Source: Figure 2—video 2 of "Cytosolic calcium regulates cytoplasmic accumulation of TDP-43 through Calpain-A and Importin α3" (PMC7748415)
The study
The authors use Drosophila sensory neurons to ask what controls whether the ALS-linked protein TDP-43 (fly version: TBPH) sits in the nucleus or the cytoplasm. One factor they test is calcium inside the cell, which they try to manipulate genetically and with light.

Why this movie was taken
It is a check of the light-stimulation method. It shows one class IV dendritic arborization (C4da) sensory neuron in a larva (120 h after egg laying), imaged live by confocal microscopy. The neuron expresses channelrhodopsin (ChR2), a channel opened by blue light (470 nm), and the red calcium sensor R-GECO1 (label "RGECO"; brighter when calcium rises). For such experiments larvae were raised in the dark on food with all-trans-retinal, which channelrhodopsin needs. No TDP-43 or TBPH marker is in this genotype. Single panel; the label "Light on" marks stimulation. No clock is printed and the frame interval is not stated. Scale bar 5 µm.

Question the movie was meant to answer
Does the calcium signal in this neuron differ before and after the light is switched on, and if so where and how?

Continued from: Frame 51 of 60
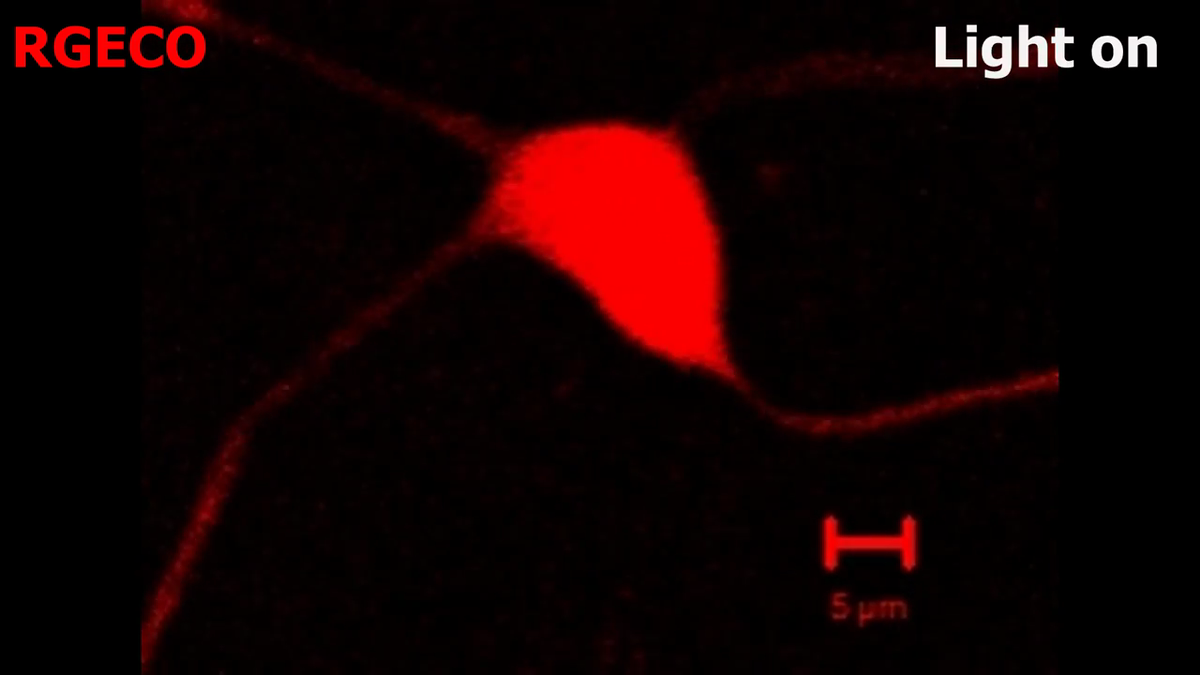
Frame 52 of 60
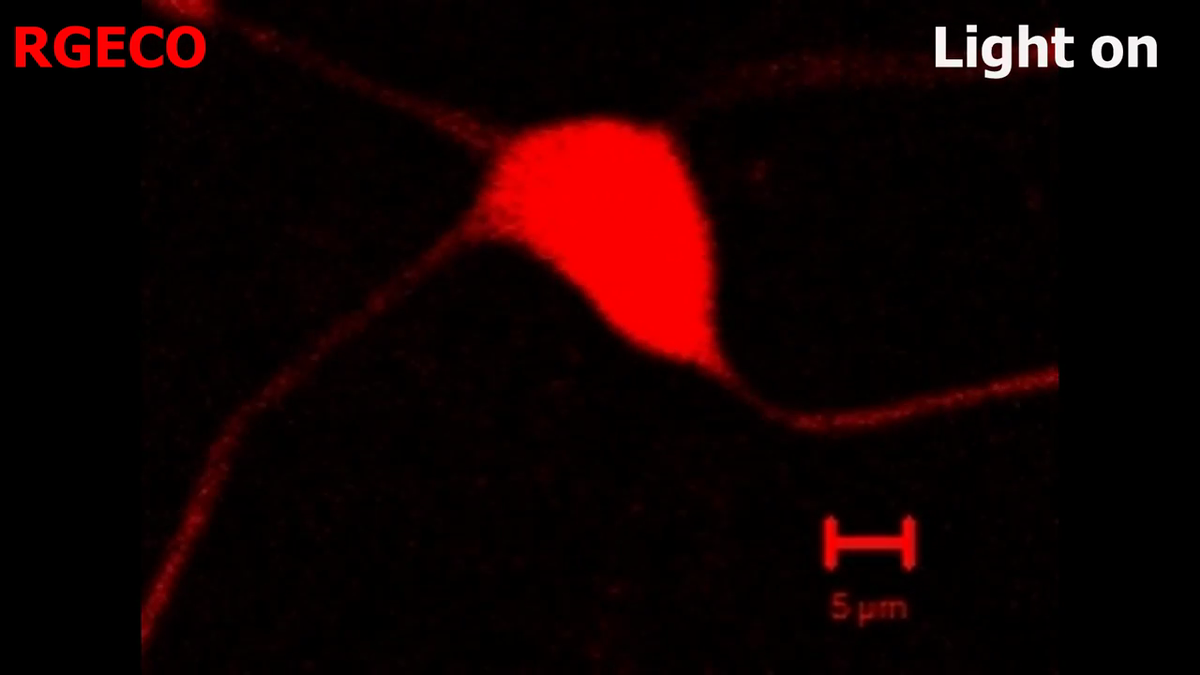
The neuron stays on its raised R-GECO1 plateau under continued light, with no new calcium event in this single-frame step. The soma remains saturated, and the main processes at both ends keep about the same signal, so nothing suggests that calcium entry has failed or that removal has overtaken it.

The soma and the attached stretches of its processes shift together by about half a micrometre, back from the displaced position of the previous frame. The dendrite-bearing end, the lower dendrite near the soma and the process at the opposite end regain a little signal as they return, which supports movement rather than calcium as the cause of that dip. The very dim neurite remains visible to the soma's shoulder, with a slight change too small to interpret. Image-to-image shifts since the light came on have typically been about three times those before it, so the tissue around this nociceptor moves more during stimulation. The movement may follow from activating C4da neurons, but this recording alone cannot show that.

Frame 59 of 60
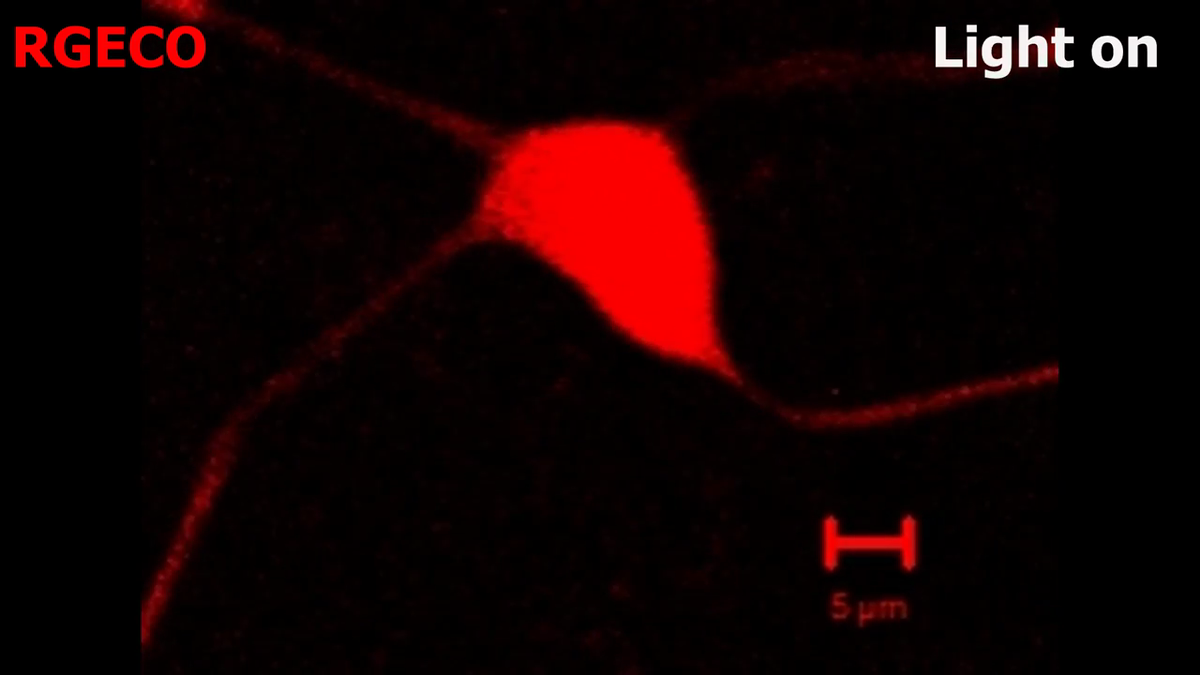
The neuron is still on its raised R-GECO1 plateau near the end of the recording, nearly 30 movie frames after the step, so if the sensor is reporting calcium, entry still keeps pace with removal. The soma remains saturated. The lower dendrite dims slightly near the soma, the upper dendrite brightens, and the process at the opposite end is about a tenth below its level at the step. This mixture fits slight focus changes, perhaps with mild sensor bleaching, better than a cell-wide fall in calcium.

Overall, the signal differs before and after light as one fast step shared by soma and neurites, followed by a smaller, slower climb in the soma and then a plateau, with no wave spreading from one compartment. Any delay shorter than one acquired image would be missed, and saturation hides the true size of the somatic rise. The light has not gone off, so the neuron has not shown whether the signal reverses. Even a prompt fall would not by itself separate ChR2-driven calcium from a direct light effect on R-GECO1: in worms carrying both, blue light gave identical R-GECO1 responses without retinal (PMC3586699).

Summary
This C4da nociceptor keeps calcium low with pumps and exchangers; depolarization raises it, largely through voltage-gated calcium channels. ChR2 is meant to supply that depolarization under blue light.

In frames 1–30 the neuron showed no large calcium transient. R-GECO1 drifted down in the soma but not in the neurites, probably from a focus shift with some sensor dimming, although a small fall in resting calcium is possible. At frame 31 the signal stepped up within one frame in the soma, the dendrites and the process at the opposite end. "Light on" followed at frame 32, on a repeat of the same image, so the two events cannot be ordered. The soma then gained roughly another 15% in its unsaturated cytoplasm, and the neuron held a plateau to frame 59, as expected if sustained entry balances removal. The cell also shifted more from image to image under light, typically 0.2 micrometre against 0.06 before; these shifts explain most uneven changes between processes better than local calcium signals. The movie ends with the light on, so recovery was not seen. The times are movie frames, since the real interval is unknown; the 60 frames hold about 30 separate images.

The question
Yes: R-GECO1 differs before and after light. The neurites brighten about twofold near the soma and threefold farther out, and the saturated core grows to cover most of the soma. The rise appears at frame 31 in every visible compartment, with no resolved spread, and persists. The processes far exceed even their frame 1 level, and a fluorescent spot outside the neuron does not brighten, so neither the earlier drift nor a general change in illumination explains the difference.

The movie answers clearly where and when the signal changes, but only partly whether calcium changes. Blue light can brighten R-GECO1 about twofold directly, and in worms expressing both it gave identical responses without retinal (PMC3586699). C4da neurons also have their own light response, but in other work blue light did not evoke the large dendritic calcium rise that heat does (PMC4786431), so that explanation is probably weaker. Saturation hides the somatic amplitude, and this is one cell without controls lacking retinal or ChR2.

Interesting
1. The neurites show no clear early peak or decay, apart from about a tenth lost by the end in the process opposite the dendrites. Residual ChR2 current, with or without continued spiking, could sustain calcium entry, but a direct effect on R-GECO1 would look equally flat. I am confident of the plateau, not its cause. Test it with controls lacking retinal or ChR2, a calcium-insensitive R-GECO1 mutant, electrical recording and light-off imaging.

2. Processes at both ends rise with the soma, but their outer stretches reach full level at once while the soma climbs a little longer and gains proportionally less. Entry through the membrane would favour thin neurites, so this hints at real calcium, but saturation, display scaling and a depth change could mimic it. ChR2 may depolarize every compartment directly, or spikes may invade the dendrites. Test it with unsaturated fast line scans, light restricted to one branch, and sodium- or calcium-channel block.

3. The neuron moves more once the light is on, swinging back and forth by up to half a micrometre per image. Free larvae in the same study bend and roll under light, so the mounted larva may be attempting escape, which would be evidence of neural activation independent of R-GECO1. The increase is measured; its cause is a guess from one animal. Test it by tracking many mounted larvae with and without retinal.

4. No nucleus stands out in the soma, even at the dimmer baseline. R-GECO1 may fill the nucleus as well as the cytoplasm, so nuclear calcium could also be rising, which would matter for a study of TDP-43 localization. This is uncertain, because saturation and cell thickness could mask a boundary. Test it with lower gain, a nuclear marker and nucleus-targeted sensors.

